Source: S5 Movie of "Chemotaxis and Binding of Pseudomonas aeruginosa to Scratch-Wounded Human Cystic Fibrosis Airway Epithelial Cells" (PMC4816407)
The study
The authors grow the human cystic fibrosis bronchial line CFBE41o- as confluent layers on coverglass, add P. aeruginosa, scratch the layer with a needle under a confocal microscope, and film how the bacteria behave before and after wounding. They vary the epithelial cells, the bathing solution and the bacterial strain.

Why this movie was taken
It is the CFTR-corrected half of a comparison with uncorrected CFBE41o- cells. The bacteria are PAO1 expressing GFP (about 2 per epithelial cell), in Ringer solution. The frames are one greyscale panel; the bright spots and short rods are fluorescent bacteria. The epithelial cells carry no dye in this experiment, and the frames have no mark for the wound. The layer was wounded after about 2 min. The methods give a 20x objective focused about 2–5 µm above the layer and one image every 20 s; no clock or scale bar is printed, so the exact timing of this file is unconfirmed.

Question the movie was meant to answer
Do the number, position and movement of bacteria change when a CFTR-expressing epithelial layer is wounded, and if so, when and where?

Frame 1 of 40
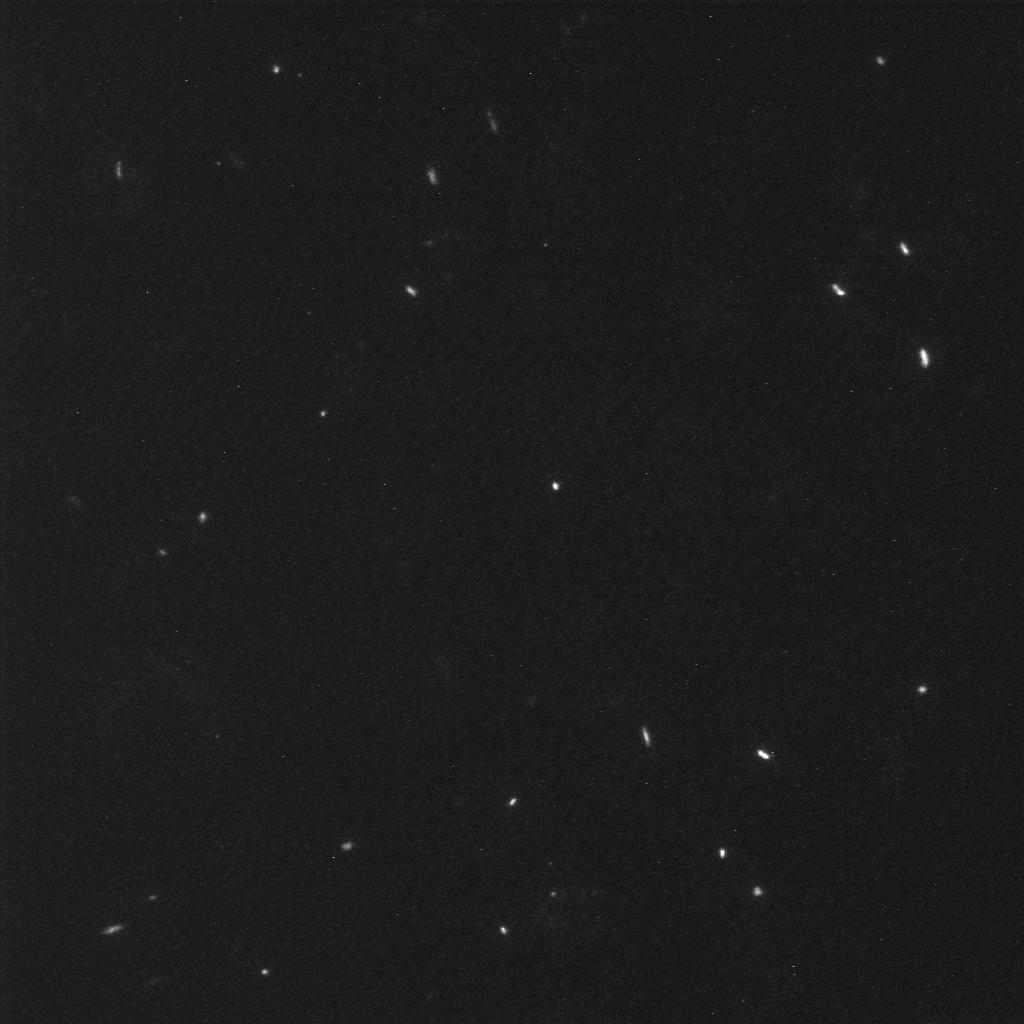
The system is a sheet of human airway cells, unlabelled and so unseen, bathed in Ringer with swimming *P. aeruginosa*. In an intact layer, tight junctions join the cells and only their apical faces meet the bacteria; the corrected CFTR there can pass chloride and bicarbonate into the surface fluid. PAO1 is a rod driven by one polar flagellum. Chemoreceptors bias its swimming toward nutrients such as amino acids, and pili and the flagellum help it attach. In other work, injured epithelium leaks cell contents and exposes basolateral membrane and matrix, which this species binds more readily than intact apical surface. The scratch will test whether bacteria gather there, and whether functional CFTR alters that response.

By the stated timing, the layer is still unwounded. The GFP-expressing bacteria are sparse and single, roughly two dozen clear cells scattered with no cluster or edge, so nothing yet marks a preferred site. With about two bacteria per epithelial cell added, many are probably swimming above the thin focal slice. Sharp, bright rods lie within that slice; round spots may be rods seen end-on, and faint smears may be cells out of focus or moving during the scan. One frame cannot separate swimmers from attached cells.

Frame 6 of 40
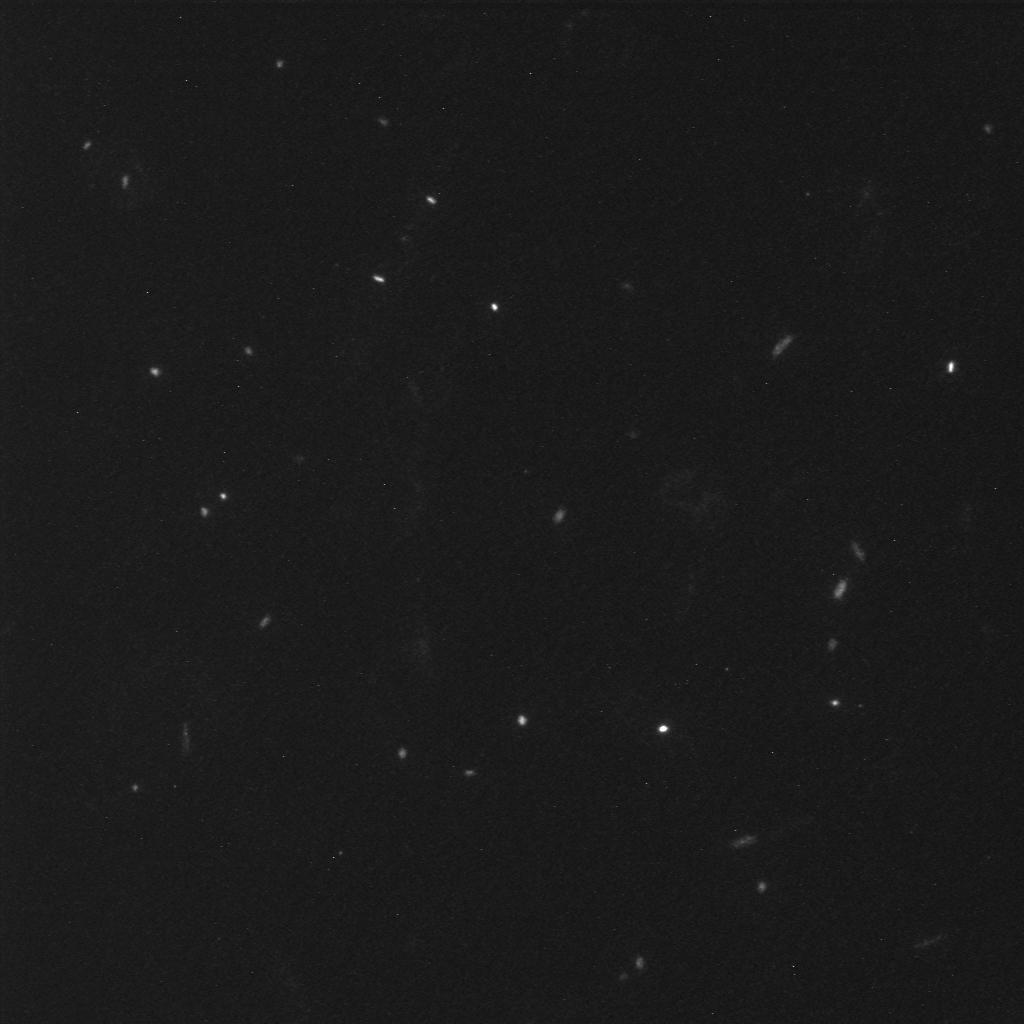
The layer itself probably changes in this interval, although the bacteria are not yet gathering. Between the fourth and fifth frames, about 80 s in at 20 s per frame, the faint background over the middle is replaced in a single step while one side keeps its old pattern. A broken line now runs through the middle with a diffuse patch across from it, and both remain in the sixth frame. Torn-cell remnants along a fresh scratch would look like this, so wounding has probably just occurred. In the study's S10 film, with stained cells, similar faint remnants line the new margin at once. Refocusing may add to the change, but would not be expected to spare one side.

About 30 to 40 GFP-expressing cells stay in focus, nearly all in a new place in each frame, as expected if swimmers continually enter and leave the slice. Faint, drawn-out cells are probably swimming during the scan. A minority linger within a body length or two. One bright rod held its place for four frames while changing angle, as a cell tethered by one pole could, and vanished when the layer changed, perhaps swept away. The short file now on one side could be chance.

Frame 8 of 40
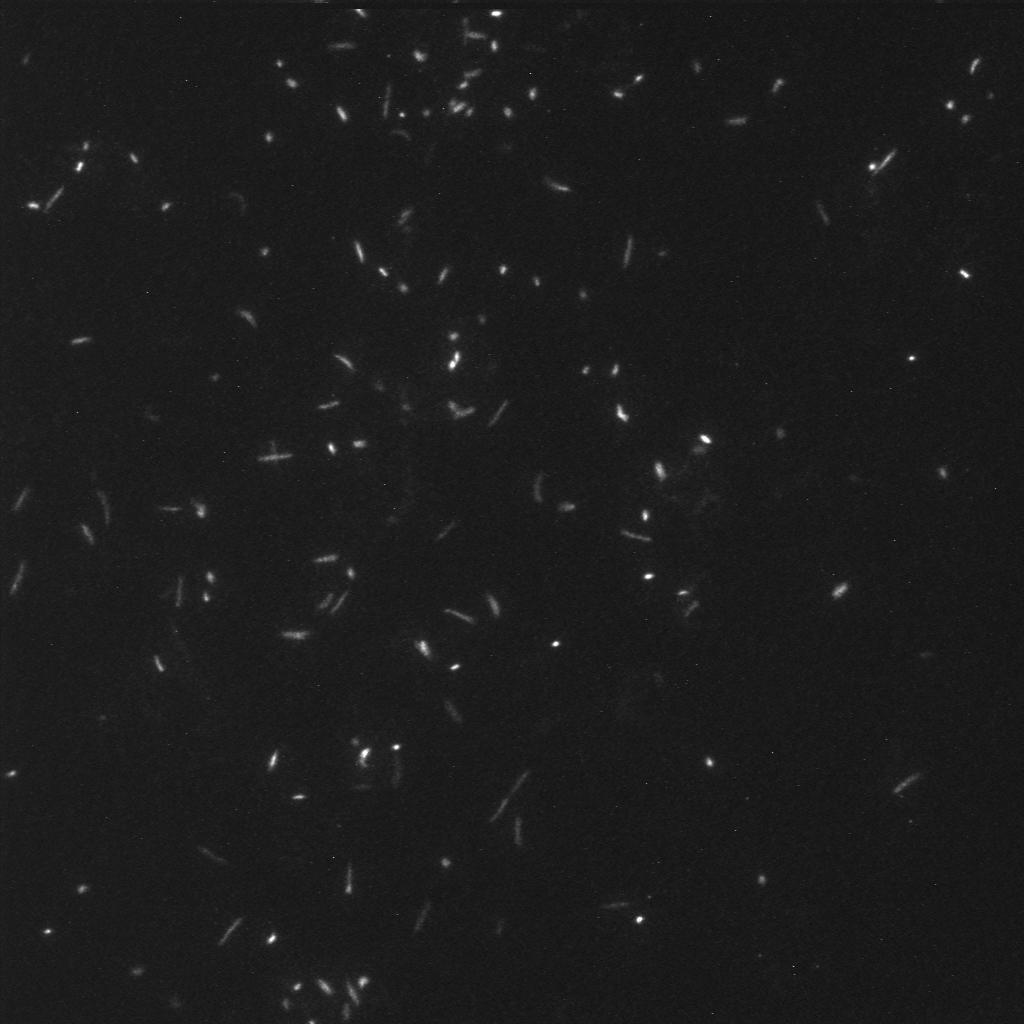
The bacteria are now massing over the layer, about 40 to 60 s after its background changed, as expected for a first response to the scratch. Some 35 GFP-expressing cells in focus rose about two and a half times in one frame and reached about 140 to 150 in the next. Division cannot do this in about 40 s, so swimmers are entering from the fluid above or alongside. Many cells draw straight or curved streaks several body lengths long, so they are still swimming rather than settled.

The gain is uneven: it is strongest in a loose, broad band through the middle, and weaker toward both sides. About twice as many bacteria lie close to the newly visible traces as an even scatter would give. That fits chemotaxis toward solutes leaking from torn cells along the wound, though needle-driven flow could also bring bacteria in. A large refocus is less likely, because two lingering bacteria and the faint diffuse patch stayed put. The earlier file has mostly dispersed, so it was probably chance.

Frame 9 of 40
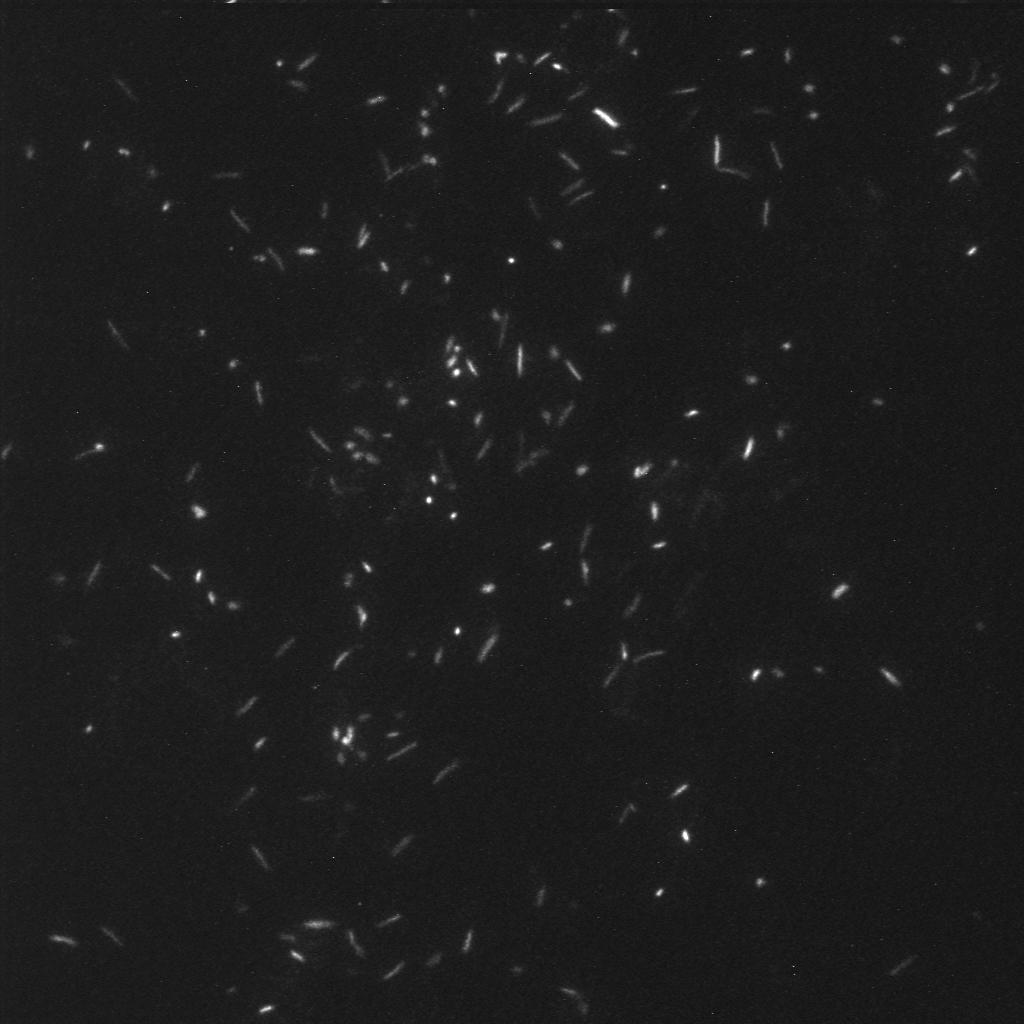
The bacteria are still gathering, but this gain is smaller than the last jump, and they are starting to bunch at particular spots. Three loose groups of roughly four to eight GFP-expressing cells now sit along the middle band, close to where two or three were in the previous frame. These spots could be individual damaged cells leaking attractant, or patches of exposed surface that hold arrivals. One interval cannot tell lasting foci from chance crowding.

Most cells around the groups are still swimming: their streaks point in many directions, which argues against needle-driven flow carrying them now. Several streaks bend sharply into a V, as expected if a cell reverses during the scan, although two crossing swimmers could look the same. In other work *P. aeruginosa* swims by run, reverse and pause, and climbs a gradient by lengthening its runs toward the attractant rather than by changing its pauses (PMC4817248). A few cells stayed in place, so some are held, while the far side remains sparse.

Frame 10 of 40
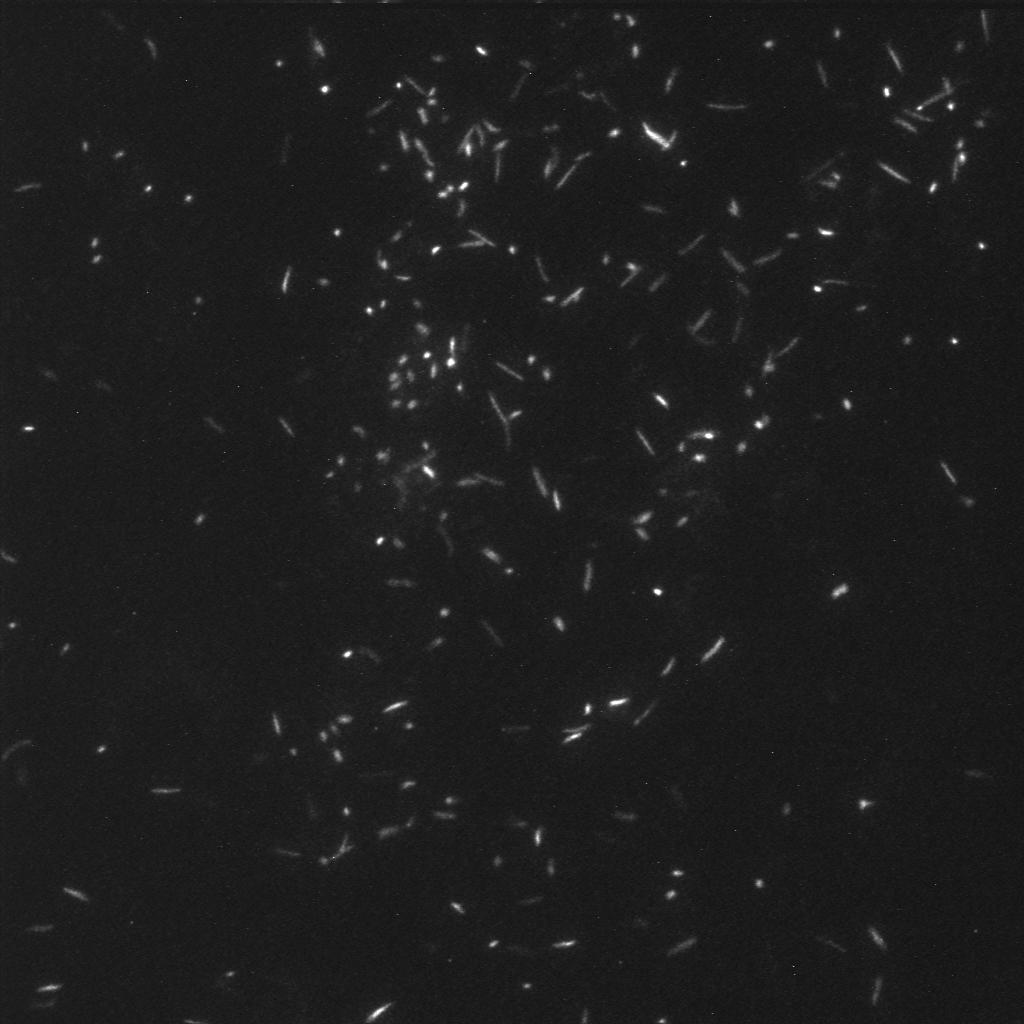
The bacteria keep collecting, more slowly than in the first surge, and some gathering sites outlast the cells in them. Near the upper of the three earlier groups, about a dozen GFP-expressing cells now form a looser, larger patch slightly to one side. The group beside it also persists, whereas the third has loosened. Positions within the groups have changed, so bacteria are probably being exchanged or reshuffled rather than firmly attached. That favours local attractant sources, such as leaking cells, over sticky patches, though one interval is weak evidence.

Many cells in the largest patch appear as short spots while those around it draw streaks. They may be slowing or briefly held there, or swimming toward or away from the layer and so seen end-on. The clearest new crowding lies farther along the same band, where streaks still point many ways and several bend into a V. A few isolated cells outside the groups have not moved, so stable attachment and gathering are not yet the same thing.

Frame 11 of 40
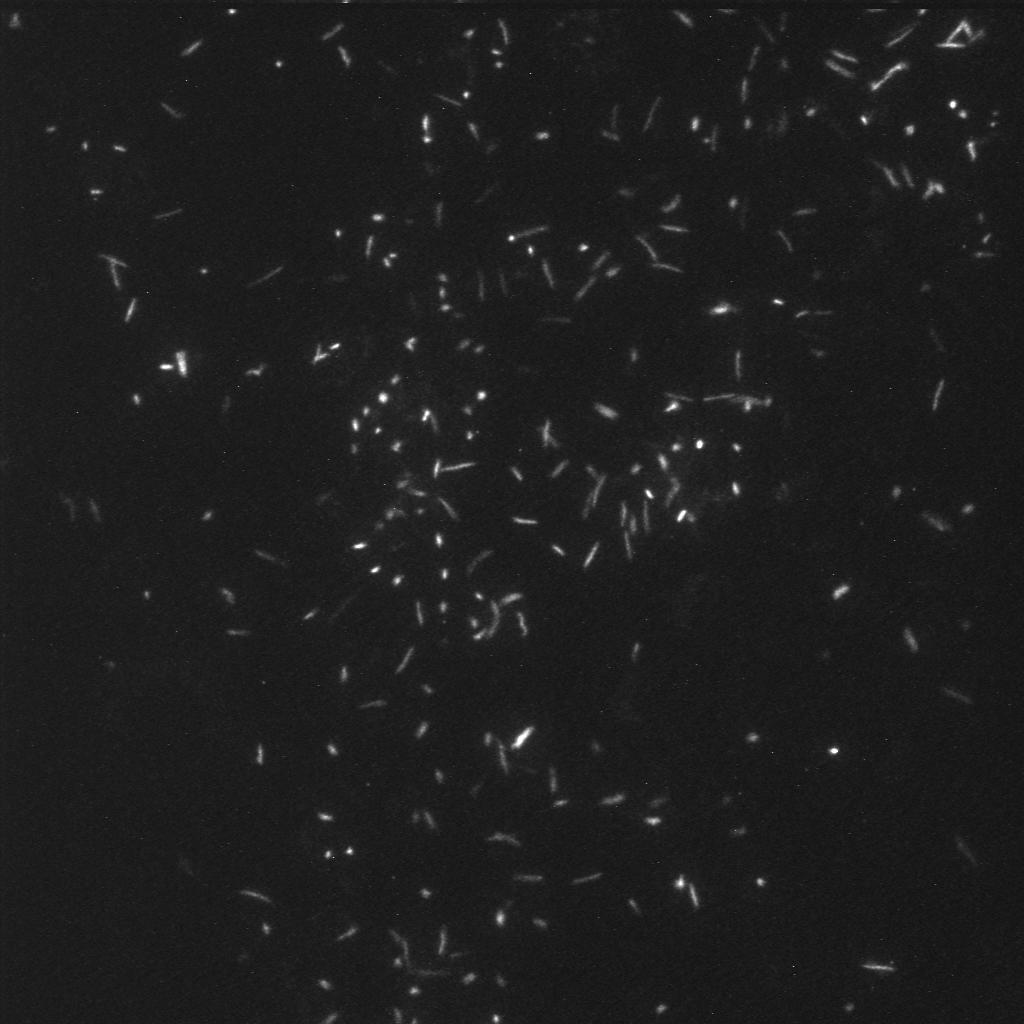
The bacteria are now redistributing more than accumulating: the number in focus is roughly unchanged, so arrivals and departures are probably near balance for the moment. The crowding farther along the band, which looked new in the last note, has mostly emptied and so was transient. On the other side of the middle region, a looser group has grown to roughly 20 GFP-expressing cells, including several nearly parallel streaks, perhaps swimmers sharing a local direction.

The largest patch persists but has spread, with its short spots rearranged. Seeing short spots there again suggests that swimming near this site differs, through slowing, brief holding or vertical motion. Loss at one site and gain at another within about 20 s fits motile cells following changing local attractant gradients better than firm binding, though random swimming also contributes. The clearest fixed cells, including one bright rod at an unchanged angle, again lie outside these groups, so attachment remains separate from gathering.

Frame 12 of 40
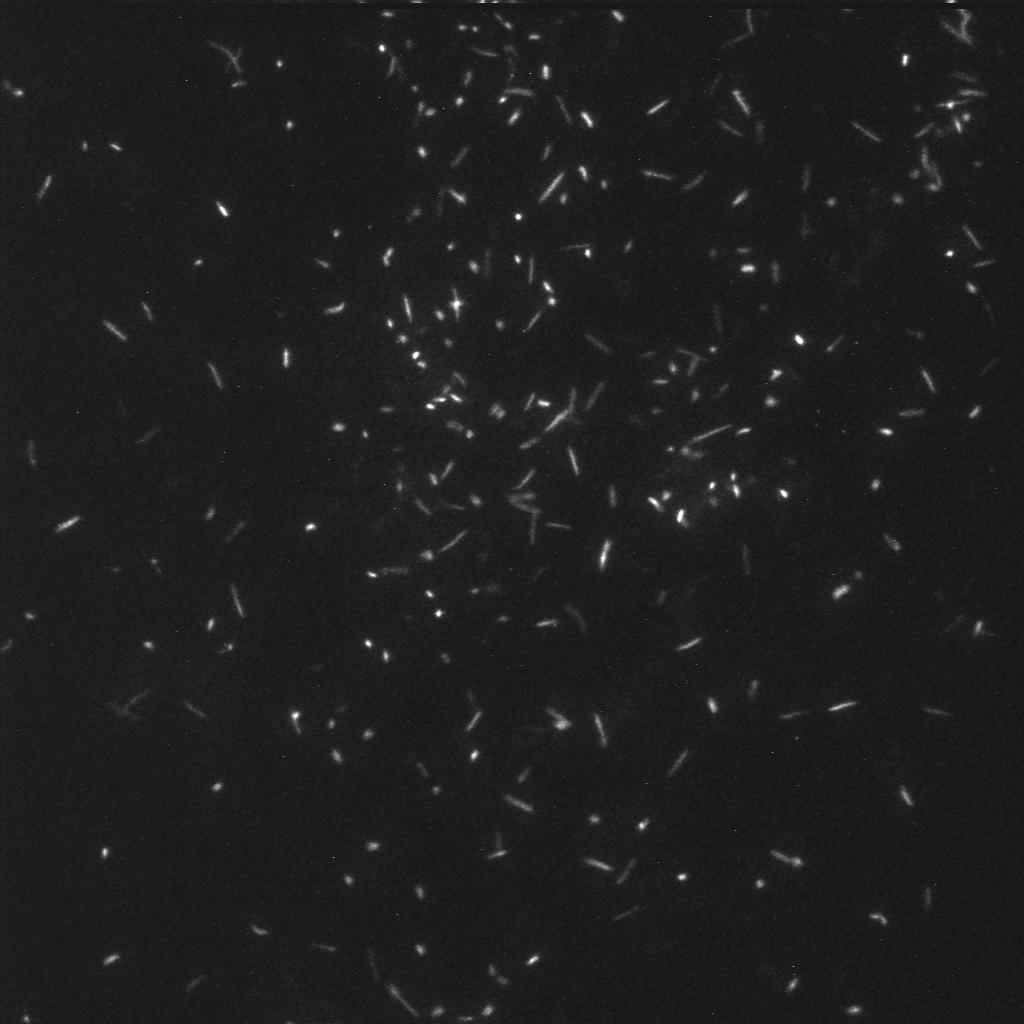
The bacteria are still redistributing within the band, with the total in focus at most slightly higher. The clearest gain is toward one end of the middle band, above the largest patch, where GFP-expressing cells have roughly doubled. The lower end has thinned a little. The patch's short spots have shifted the same way, and their earlier position now holds fewer of them. This would fit swimmers following an attractant source that is spreading or changing strength along the wound, but one interval cannot exclude random crowding.

The looser group beside it persists, but its nearly parallel streaks have gone, so that alignment was brief and probably not sustained directed travel. At its edge, a bright rod and a second short cell have kept their places while neighbours rearranged. This qualifies the earlier note: a few cells may be held within gathering sites too. The isolated bright rod also remains fixed, yet most bacteria keep moving, so gathering still depends mainly on swimming.

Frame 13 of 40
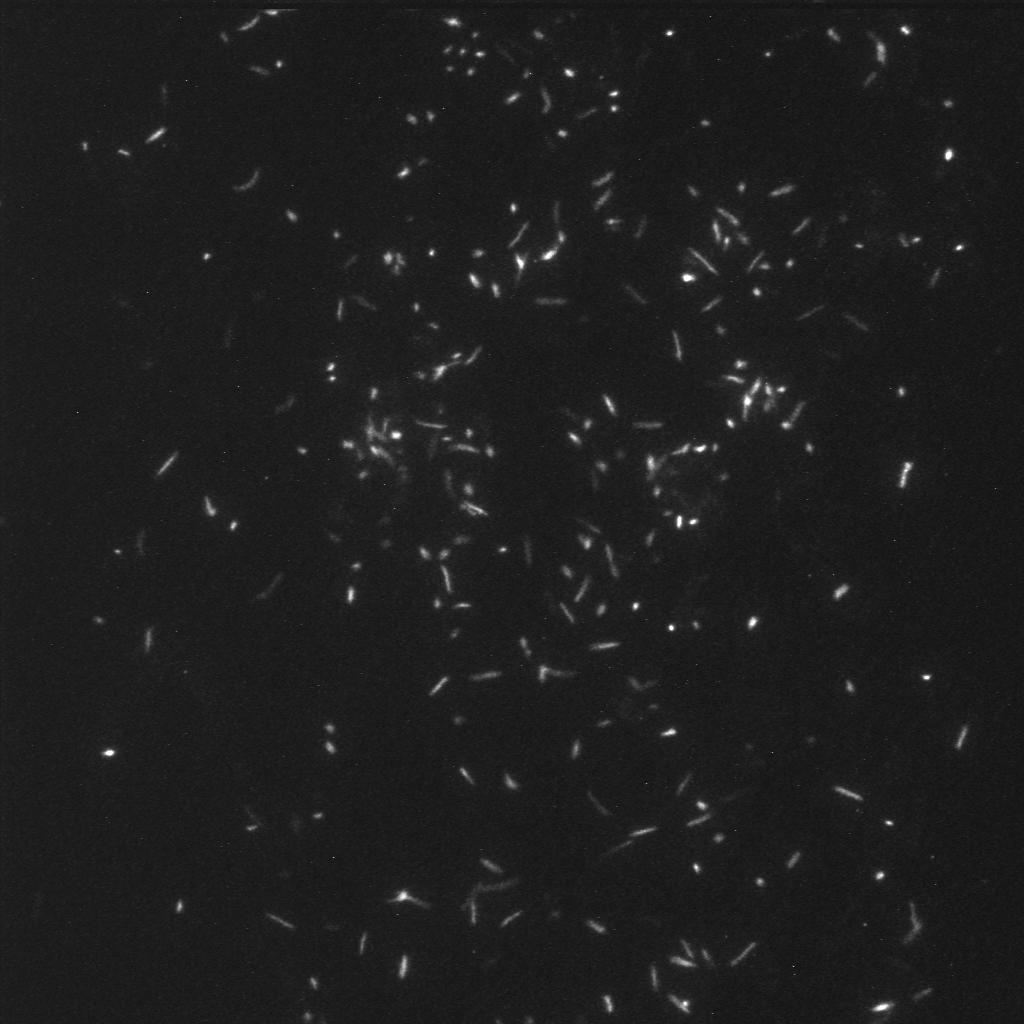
The bacteria are breaking up from a loose band into more separate clusters, with the total in focus about the same or slightly lower. Swimmers have thinned between the largest patch and the group across from it. Roughly a dozen GFP-expressing cells have newly collected above that second group, and a tighter knot has formed between the two. Several local attractant sources, such as individual leaking cells, would explain this better than one uniform source, though chance crowding remains possible.

In the second group, bacteria now partly encircle a faint diffuse centre about the width of a small cluster. They may be lining the edge of a rounded, damaged epithelial cell, but the unlabelled layer cannot confirm this. One bright rod at its lower edge has kept its place, as has the isolated rod.

The earlier gain toward the upper end has largely reversed, and the largest patch's densest part now lies lower, so that shift was a fluctuation rather than a spreading source.

